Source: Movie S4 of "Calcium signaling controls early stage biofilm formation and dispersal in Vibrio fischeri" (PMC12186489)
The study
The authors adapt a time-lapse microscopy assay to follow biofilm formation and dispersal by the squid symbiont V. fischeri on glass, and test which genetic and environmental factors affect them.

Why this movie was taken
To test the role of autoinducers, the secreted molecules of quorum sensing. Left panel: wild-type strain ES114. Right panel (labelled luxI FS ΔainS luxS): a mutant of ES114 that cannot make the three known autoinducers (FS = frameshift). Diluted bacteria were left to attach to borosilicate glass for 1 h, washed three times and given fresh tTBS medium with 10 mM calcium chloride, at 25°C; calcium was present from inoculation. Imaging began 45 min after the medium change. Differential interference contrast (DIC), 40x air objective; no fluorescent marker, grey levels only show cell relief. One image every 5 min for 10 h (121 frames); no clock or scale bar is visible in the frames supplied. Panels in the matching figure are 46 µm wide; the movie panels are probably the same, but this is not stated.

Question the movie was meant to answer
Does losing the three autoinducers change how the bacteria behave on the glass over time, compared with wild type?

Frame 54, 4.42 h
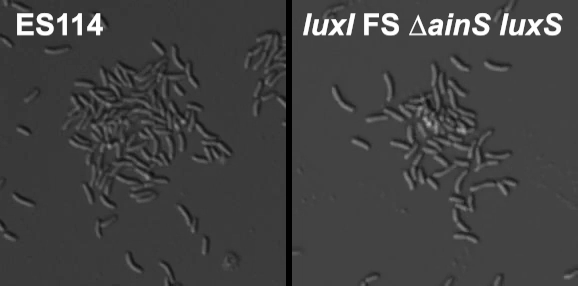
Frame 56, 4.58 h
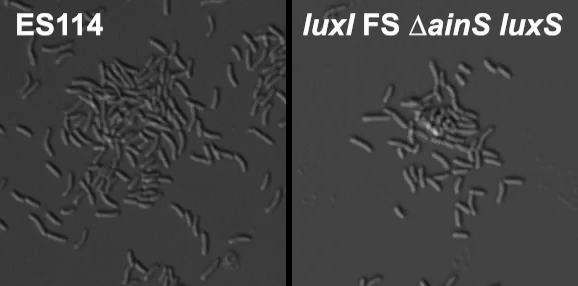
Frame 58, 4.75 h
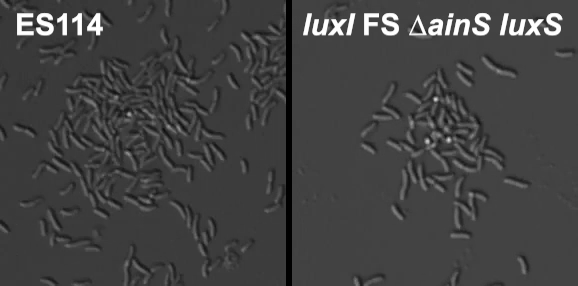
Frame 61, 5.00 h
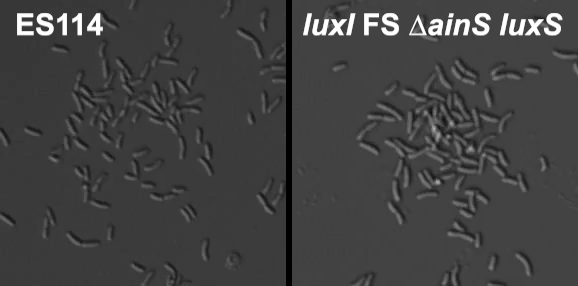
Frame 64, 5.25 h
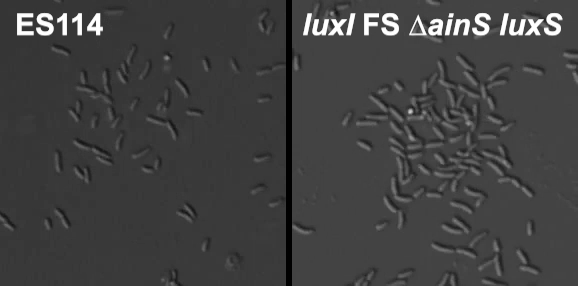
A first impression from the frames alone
A surge of new cells on the glass precedes collective dispersal in both strains. ES114's open glass gains many rods between about 4.50 and 4.75 h, and its cluster empties from 4.83 h. The mutant's outskirts and lower margin fill between about 5.08 and 5.25 h, and its cluster empties by 5.33 h. The surge comes about half an hour later in the mutant, as dispersal does, so the lead of about 15-20 min looks similar. The notes describe each surge but do not link them. Surge and dispersal may share a cause: cells released first elsewhere could land here briefly, or the swimming population may pass a density at which the medium changes. Recent arrivals leave with the older cells, so age of attachment does not protect them. One field per strain; the lead is inferred from coarse counts.

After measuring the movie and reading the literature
Newcomers crowd the glass just before mass exit
In 14 of 15 filmed fields at about 10 mM calcium, more free-swimming cells settled on bare glass in the half hour before the bacteria left together than growth alone predicts, but what links the two events is untested.

The first reader noticed that bare glass around the clusters gains cells shortly before the clusters empty. This is seen. In ES114 the open glass fills over frames 54-58 and thinning starts at frame 59; in the mutant the margins fill over frames 61-64 and emptying starts at frame 65. Counting only objects well away from any earlier cell, ES114 goes from 0-4 landings per frame to 5, 8 and 11. The mutant's strict count is weak and partly overlaps its exit. Onset to area peak is 25 min in both.

What causes it is untested: no movie shows swimming density, nutrient, oxygen or c-di-GMP, or the well's other fields.

It repeats in 14 of 15 panels at about 10 mM calcium, where the rise in the last 30 min exceeds growth. The alignment favours a rise; another gave 11 of 12, with main ES114 against and three panels not reached. The lead is 10-45 min in 12 of 15, and 60, 80 and -10 in the rest. S7 ES114 disperses with no surge and its vehicle control is borderline. At 20 mM calcium both events are late; at 40 mM landing is sparse and late and there is no dispersal.

Does it need a cluster? In 1 of 2 panels clearly not: after EGTA had dissolved the cluster, glass fills in frames 77-81 and clears at frame 82, though an earlier rise there led to no abrupt loss. The no-calcium panel fills and thins by eye, but its rise barely exceeds growth and I chose its event frame.

After the peak, newcomers still present 5 min later fall from 335/551 to 479/1545. Counted arrivals stay high, but more of them may be passing swimmers. Isolated cells shorten through the event, compatible with slowing growth.

I favour, at 0.45, one condition reached as the population grows, with both surge and exit as consequences. Growth of the swimmers alone (0.25) and cells released elsewhere in the well (0.22) remain open. The surge causing dispersal is not shown.

The source paper, the nearest work opened, plots an area jump before dispersal in Figs 4B, S1, S4 and 2C, absent in some curves, and does not discuss it in the text I read. Figs 1, 3, 6, 8 and several supplementary pages were not opened. Searches found no earlier report of a landing surge before dispersal. The decisive test: count landings and stays in all five fields of every well, including EGTA and no-calcium wells.

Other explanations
1. Plain growth of the swimming population, with dispersal falling near the end of growth (0.25). For: the earlier 30-min step fits growth, counted landings stay high afterwards, leads vary. Against: the last step is about x3 pooled when x1.3-1.7 is expected; faster shedding from clusters would weaken this.

2. Cells freed from clusters elsewhere in the well land here briefly (0.22). For: the clearest spikes in published area curves go with the widest spread of dispersal times, while abrupt curves (2024.08.07 mutant in Fig. S4, triple mutant in Fig. 2C) have little or none. Against: the EGTA surge comes over 3 h after its cluster dispersed (1 panel). Untested: needs the other fields.

3. Daughters of nearby attached cells, or cells sliding from a loosening cluster (0.05 as main cause; larger in the mutant, whose strict landing count is weak). Against: the distance rule and filling far from clusters.

4. Imaging artefact, or swimmers caught in passing (0.02 as sole cause). Against: 61% of pre-peak newcomers are still there 5 min later. The other 39% may be passers-by.

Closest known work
Nearest: PMC12186489 (source, opened). Same cells and dispersal, with the area spike plotted. Left as new: landings counted on bare glass before the exit, the drop in stay afterwards, and one EGTA panel with surge and loss but almost no cluster.

PMC6872173 (V. cholerae autoinducers and dispersal, passages opened): HapR peaks just before collective dispersal. Same: density-linked switch. Differs: autoinducer-driven; the passages do not describe settling on bare glass.

PMC9851616 (Caulobacter, low oxygen, passages opened): low oxygen promotes dispersal of newborn cells by preventing attachment. Differs: attached cells are not dislodged, no preceding surge in the passages.

Abstracts or openings only: PMC7768729 (V. cholerae dispersal screen), PMC2677461 (P. aeruginosa aggregates disperse on starvation), PMC6344620 (P. aeruginosa dispersed cells reattach rapidly; after dispersal, not before).

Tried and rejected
- A fixed lead of 15-20 min: -10 to 80 min over the 15 panels at about 10 mM calcium, 100 min in EGTA.
- 'Arrivals continue unchanged and only stay fails': counted arrivals stay high, but passing swimmers cannot be separated after the peak, so withdrawn as a firm claim.
- 'Age of attachment does not protect': coverage 25 min after the peak was higher on long-occupied than on newly occupied glass in 14 of 15 panels (ES114 0.40 against 0.17; mutant 0.30 against 0.22; S5 calcium equal). This goes against the first reader, but crowding inflates the older value, so it does not show that age protects.
- Mutant delay as an autoinducer effect: Fig. S4 replicates go both ways.
- Steepest-drop alignment: late for slow drops such as main ES114, and stopped before 3 of the 15 panels.
- Event frames set by hand: no calcium (frame 57; its larger area peak is later, frame 74) and 40 mM (frame 100, no dispersal).

